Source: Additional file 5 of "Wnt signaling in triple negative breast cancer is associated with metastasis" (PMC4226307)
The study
The authors compare gene expression in breast tumours of different subtypes, with a focus on Wnt/β-catenin signalling in triple negative breast cancer, and test in cultured triple negative cell lines what interfering with this pathway does to cell behaviour.

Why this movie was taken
It is one of two movies from a scratch-wound assay on HCC38 cells, a human triple negative breast cancer line, in which cells given sulindac sulfide (used as an attenuator of Wnt/β-catenin signalling) are compared with vehicle-treated cells. The caption does not say clearly whether this file shows the drug-treated or the vehicle-treated cells. A confluent layer on fibronectin-coated glass was scratched and filmed live at 37°C with CO2. Single panel, bright-field, no fluorescent marker, 10x objective, one image every 10 min, 126 frames. The printed clock, in seconds, runs from about 6 s to 75020 s (about 20.8 h). The label Z = 50.75 is also printed. No scale bar.

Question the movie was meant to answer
How do the cells at the two sides of the scratch behave over time under this condition, for comparison with the other condition?

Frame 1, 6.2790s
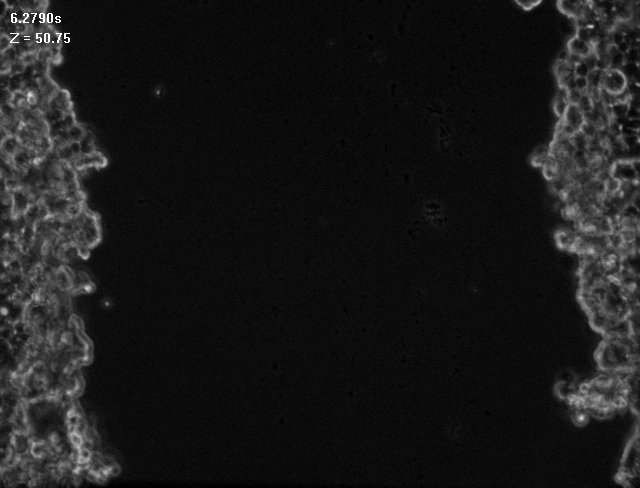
HCC38 cells, a triple negative breast cancer line, form a confluent epithelial-like sheet, and the scratch has split it into two facing margins. Cells in such a sheet are held by their neighbours and by integrins gripping fibronectin. In other wounded sheets, losing neighbours on one side frees edge cells to polarise: Rac and Arp2/3-driven actin pushes out lamellipodia, new adhesions form, myosin pulls the body forward, and cell-cell junctions pass the traction to the rows behind. β-catenin could matter twice here, as the cadherin partner at junctions and as the TCF co-activator driving genes for motility; knocking it down slows wound filling by HCC38 cells, although their resting TCF reporter activity is not significant [PMC4319896]. Sulindac sulfide is used to dampen the second role, though it also inhibits cyclooxygenases; whether these cells received it is not stated.

In the first frame no clear response is visible, though the delay since scratching is not given. Both margins are ragged, with torn clumps and rounded, strongly refracting cells, as expected when cells are ripped from their neighbours and recoil, and an open tear lies just behind the lower left edge. No broad, flat lamellipodia reach into the gap, although very thin ones could escape this contrast. The gap holds almost no cells, only scattered specks, probably debris, so early closure would have to come from the margins, by migration, spreading or division.

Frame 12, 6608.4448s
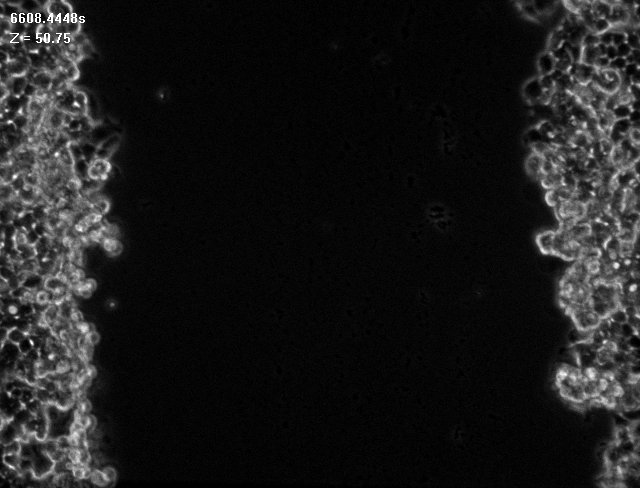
Both margins have begun to move, the right about twice as far as the left, and together they have already narrowed the gap by roughly 8% in 1.8 h. On the left margin a few cells flatten into thin, dark, striated extensions within about 20 min and then gain roughly one more cell width; on the upper right margin, cells spread outward more steadily and furthest. This early timing fits actin-driven protrusion and new integrin-fibronectin adhesions better than new gene expression or division. It could also be torn, piled-up cells simply relaxing back onto the glass.

Elsewhere, especially along the lower left margin, the smooth edge breaks into separate rounded, refractile cells and hardly advances, and the torn clump on the lower right becomes a compact knot. These cells probably have weak substrate grip or loosened junctions after the injury, though blebbing, dying or mitotic cells could look similar. Behind the margins individual cell outlines sharpen, perhaps as the sheet settles, though a focus change could contribute.

No cell crosses the gap, which remains wide, and without the other condition this uneven response cannot be attributed to sulindac sulfide.

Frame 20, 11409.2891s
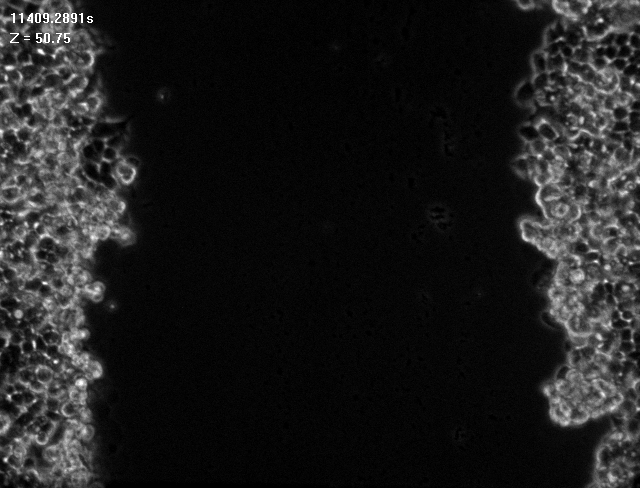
The margins are now moving as cohesive groups, though unevenly. On the left, the early extensions have become a cobblestone patch of thin, flat cells that stay in contact as they advance, so their junctions are holding, and the edge above the patch creeps out as well. A rounded, lobed cell moves outward at the patch's front, probably carried by the patch or crawling with it; its persistence and outward movement make simple detachment less likely.

Much of the right margin also creeps forward, and thin, dark cell edges appear beneath its piled-up cells, probably new lamellipodia. The lower knot broadens into a thick, lobed mass and joins the sheet above, so its cells are probably viable and still adhesive rather than dying. Sustained advance over 80 min favours active traction over the passive relaxation considered earlier.

The lower left edge stalls. A rounded cell that had jutted out at its base slips along the edge and out of view, while open spaces just behind the edge fill in. Those cells may be closing nearby tears, or pulled inward by actomyosin tension, before advancing. The main gap narrows by only a few percent.

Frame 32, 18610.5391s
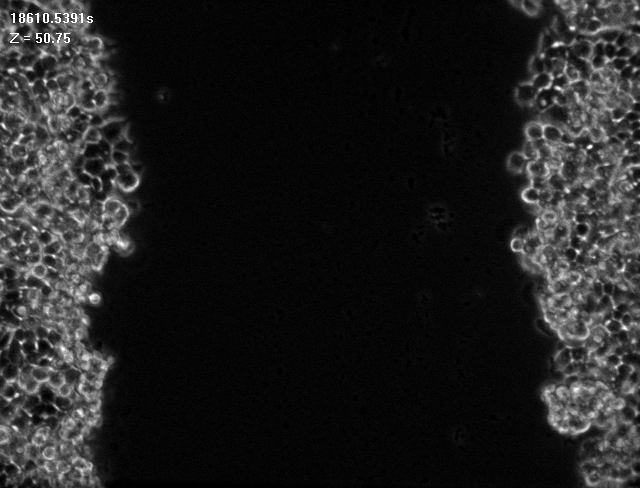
The two sheets keep advancing as connected groups, but very slowly: after two more hours the gap is only slightly narrower. On the left, the lobed cell at the front of the cobblestone patch flattens and becomes part of its edge, so it was probably a viable cell still gaining substrate grip.

Along the lower left margin, rounded cells push out as a short finger, then fold back against the sheet, leaving a blunter edge slightly ahead of its old position. Their neighbours probably held them through junctions while their own adhesions were too weak to sustain the advance. Cells just behind show clearer polygonal outlines, consistent with spreading and tightening contacts.

The right margin gains most in its middle and at its base, yet many edge cells stay rounded without broad lamellipodia, and the lower knot remains thick and lobed. Cohesion may be outcompeting attachment to fibronectin here; whether sulindac sulfide contributes cannot be judged.

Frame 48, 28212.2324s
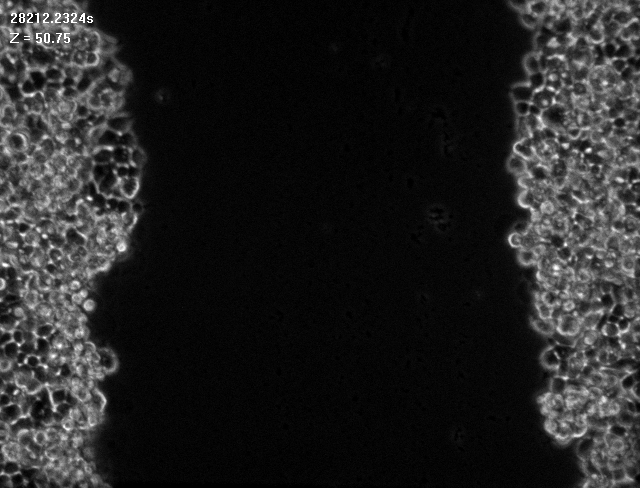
The left margin is now adding cells as well as creeping forward. In the cobblestone patch, a flat cell at the upper front rounds into a smooth sphere within 10 min, stays round for about an hour, with a short bar across its middle near the end, then pinches into a doublet within 10 min and flattens back into the mosaic as two cells. One cell becoming two in this sequence is a division, and the bar could be the metaphase plate, though nothing labels the chromosomes. In dividing epithelial cells, cortical actomyosin drives the rounding and the daughters then rebuild adhesions. Some rounded edge cells elsewhere may therefore be dividing rather than poorly attached.

Just below, a ragged clump is drawn into a smoother edge as flat cells fill in beside it, while a neighbouring cell repeatedly extends a thin protrusion with little net gain. On the lower left, a flat cell spreads from beneath the rounded cells of the earlier finger. Some upper right edge cells become flatter and more angular, consistent with better substrate grip. Yet after 2.7 h the gap has barely narrowed, and no cells leave the sheets. The margins are reorganising and staying cohesive more than migrating; any effect of sulindac sulfide remains untestable here.

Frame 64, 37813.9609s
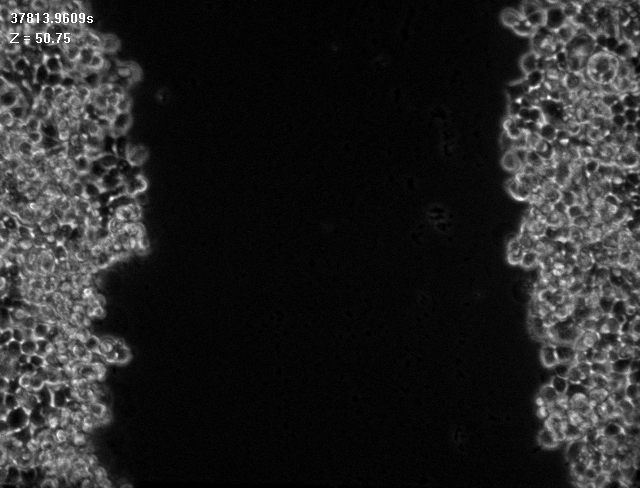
The sheets still advance as connected groups, but the fastest part of the left margin is now the thick, piled-up cluster just below the cobblestone patch. Its edge moves out one to two cell widths in 2.7 h, catching up with the patch, while a lobe at its tip pushes out and is then absorbed into a blunter front. Flat leader cells therefore aren't the only drivers: hidden basal protrusions, or crowding and pushing from behind, probably contribute.

Beneath this shoulder, the sheet edge stays smooth and taut while the notch persists. A shared actomyosin cable could produce this, as in other epithelia, but so could cells stretched by the advancing cluster.

Lower on the left, a short group of rounded cells extends without separating. The upper right margin gains less than a cell width or so. One of its flattened, angular cells stays spread and keeps its points throughout, so substrate grip there can last for hours, while many neighbours remain rounded. Junctions evidently hold, yet the gap remains largely open; the treatment remains unknown.

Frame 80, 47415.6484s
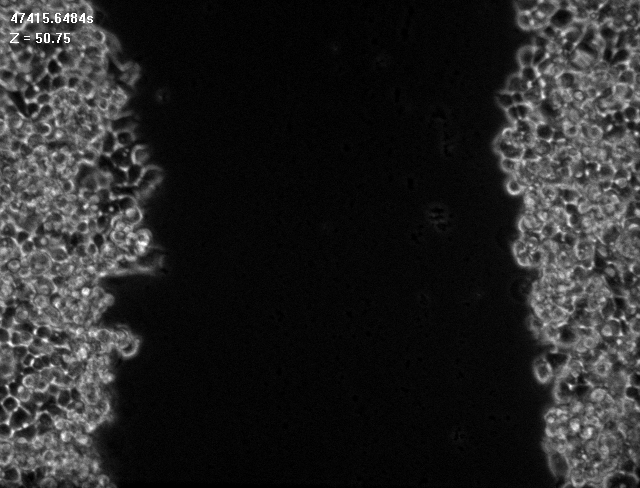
A flat, spread cell, or a small group, now emerges from beneath the thick left cluster, favouring the hidden basal protrusions I proposed, although crowding from behind may still contribute. A faint veil appears under the cluster within about 50 min, becomes a clear fan by 1.8 h, softens, then extends again about one cell width beyond the piled-up cells. This is probably a lamella driven by branched actin and anchored to fibronectin. Its straight lower flank runs back to the notch, so the taut edge noted earlier may be a tensed actin bundle in the cell rather than a multicellular cable.

Front cells of the cobblestone patch also become angular and advance roughly one cell width while keeping contact. The rounded finger below barely gains.

On the lower right, one bulge retreats while the base advances, and an edge cell is drawn out on a narrow stalk, then rounds up beside a cleft, probably because its junctions are straining. After 13 h these cells can spread, but only locally, and the gap remains wide.

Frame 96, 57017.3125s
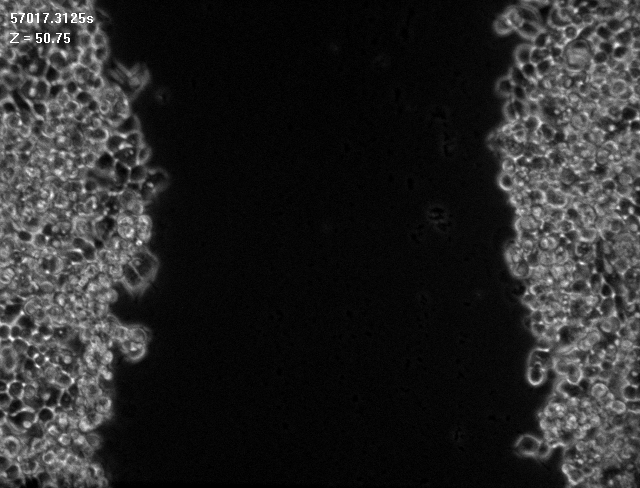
The flat cells under the left cluster are cycling between protrusion and retraction, with little outward gain. Their fan withdraws within about 50 min, reaches out again by 80 min, then rounds and broadens sideways into the notch. It ends as a compact, angular front split by a line, probably a junction between two cells, though a fold or actin bundle is possible. Losing the straight flank as the fan reshapes favours a transient, tensed bundle over a lasting multicellular cable. Such cycling suggests that new adhesions often fail to hold against myosin pull.

The cobblestone patch fills in its ragged upper edge more than it moves outward. Most of the right margin's middle creeps forward by up to a cell width. At the right margin's upper end, a linked clump of a few cells swings out into the gap within about 40 min, holds for over an hour, then begins to fold back. Near the base, an edge cell that lay along the sheet also extends outward, rounds up and becomes a short, linked chain, while the edge below retreats; the stalked cell above also stays tethered. Junctions still resist escape after nearly 16 h, and the gap remains wide.

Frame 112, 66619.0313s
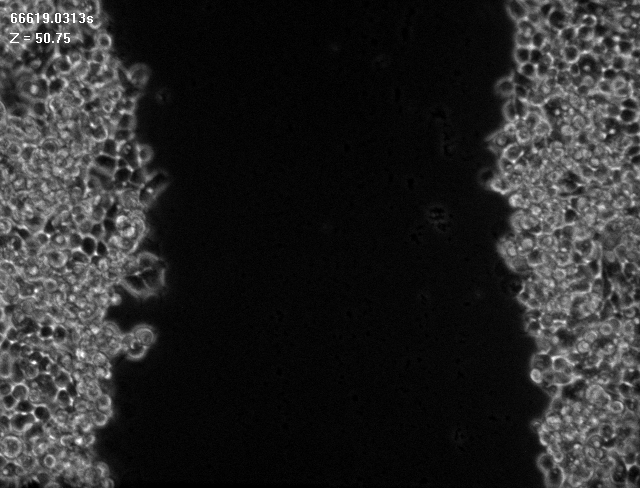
The flat cells under the left cluster keep probing the fibronectin, but junctions still govern what happens at the edges. Within about 30 min their compact front spreads into a fan with an inward-curved edge between pointed corners, probably actin arcs pulling between a few adhesions. By about 80 min it is reshaping, and it ends compact again, only slightly farther out. Its dividing line vanishes as the fan spreads, then returns branched, so my junction reading is less secure; folds or tensed actin bundles fit as well.

On the right, the outward chain near the base folds back against the sheet within about 50 min and becomes part of its edge. The stalked cell stays tethered for over two hours, then is incorporated among its neighbours, and the upper clump is also drawn in. Contractile junctions probably reel these cells back. Meanwhile, the left finger narrows at its neck without detaching, and the right middle advances by under a cell width. After 18.5 h the gap remains wide.

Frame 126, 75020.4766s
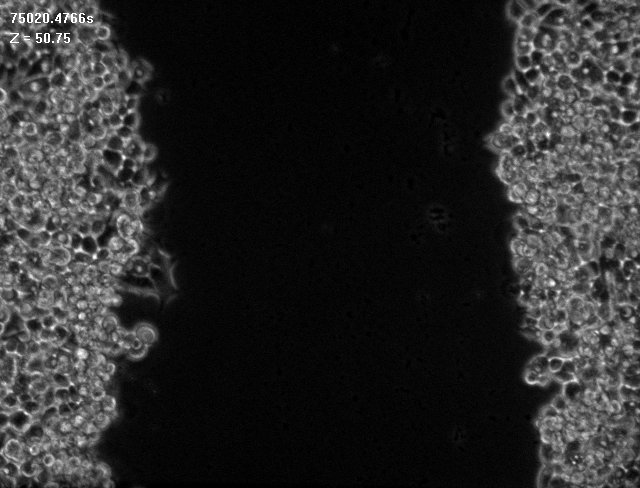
The flat cells under the left cluster repeat their spread-and-retract cycle, but this time gain a little ground. Within 20 min they spread into a pointed fan, round up by about 70 to 90 min, then spread again by 2 h, ending roughly half to two thirds of a cell width farther out. The concave edge between pointed corners returns with each spreading phase, supporting contractile actin arcs strung between a few fibronectin adhesions. This rounding hardly pulls the front back, so perhaps some adhesions now survive the retractions. As the front rounds, its dividing lines close into outlines around separate bodies, which makes cell junctions, and so a small group of cells, more likely than folds.

Elsewhere, remodelling outweighs migration. The cobblestone patch's angular front cell narrows to fine points but keeps its reach, and cells protruding from the upper right margin are drawn in, leaving a smoother edge. Near the right base, a lobed group pushes outward above a cleft yet stays attached; the left finger also remains tethered.

After 20.8 h both sheets are alive, cohesive and locally motile, but the gap remains wide. Weak, short-lived traction and strong junctional restraint would explain this; this movie alone cannot show whether sulindac sulfide matters.

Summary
HCC38 cells close a scratch only if edge cells grip fibronectin, pull, and pass that traction backward through their junctions. At 6 s the torn margins are ragged and show no obvious lamellipodia. By 3.2 h both sheets advance as connected groups, with flat cells on the left and thin edges beneath piled-up cells on the right, which leads. This phase supplies nearly half of the total narrowing, so the early response is patchy but the most productive, perhaps helped by relaxation of torn cells.

From 3 to 10.5 h, short fingers extend and are partly reabsorbed, and one edge cell divides. From about 11 h, flat cells under the left cluster repeatedly spread and retract, while stalked cells and chains on the right are drawn back into the sheet. After 16 h net advance is only about 1% of the original width. By 20.8 h the gap has narrowed by only about a quarter. Weak or short-lived traction, restrained by persistent junctions, is the likely explanation.

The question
Under this condition, both margins advance unevenly and cohesively but do not close the scratch. The left advances along most of its length, including above the cobblestone patch, but hardly at its base; the right advances by a similar amount at every level. No cells are seen migrating freely into the gap. The frames at 6 s, 3.2 h, 10.5 h and 20.8 h show early narrowing that then slows; those at 15.8 and 20.8 h show local remodelling with little net gain.

In the companion movie the left margin first recoils, but the gap then narrows by about 40% over the same 20.8 h, is still narrowing after 16 h, and the right margin carries broad, flat lamellae. Sulindac sulfide reduces lamellipodia in HCC38 cells on fibronectin and leaves MDA-MB231 cells with few, truncated lamellae at a wound [PMC5190013]. The slower, lamella-poor sheet here is therefore more probably the treated one. That is an inference: neither movie states its treatment, each is one field, and the sheets differ from the start.

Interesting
1. Advance fades from about 4% of the original width per hour at first to about 0.2% after 16 h, while the sheets stay alive and locally motile. Early relaxation, crowding or declining traction could explain this. The companion sheets, of the same line, keep closing, so fading is not inevitable. I am fairly sure of the slowing, not its cause. Edge tracking with traction-force microscopy, with and without a proliferation block, would separate the explanations.

2. Flat cells under the left cluster cycle between spreading and retraction, while most edge cells stay rounded. They may be a more adhesive or mesenchymal-like subset, or merely cells with free substrate. The cycling is clear; a distinct identity is a guess. Live paxillin and actin reporters, vimentin and E-cadherin staining, and varied fibronectin density or mild myosin inhibition would test this.

3. Unusually large, ringed bodies lie within the upper right sheet. One with a refractile core stays in nearly the same place from about 6.5 to 16 h; a neighbouring ring holding smaller round bodies is distinct only from about 9 to 11 h. They could be cell-in-cell structures, giant cells, vacuoles or overlapping cells, and confidence is low. Confocal imaging with membrane and nuclear labels would distinguish these; ROCK inhibition would test entosis.

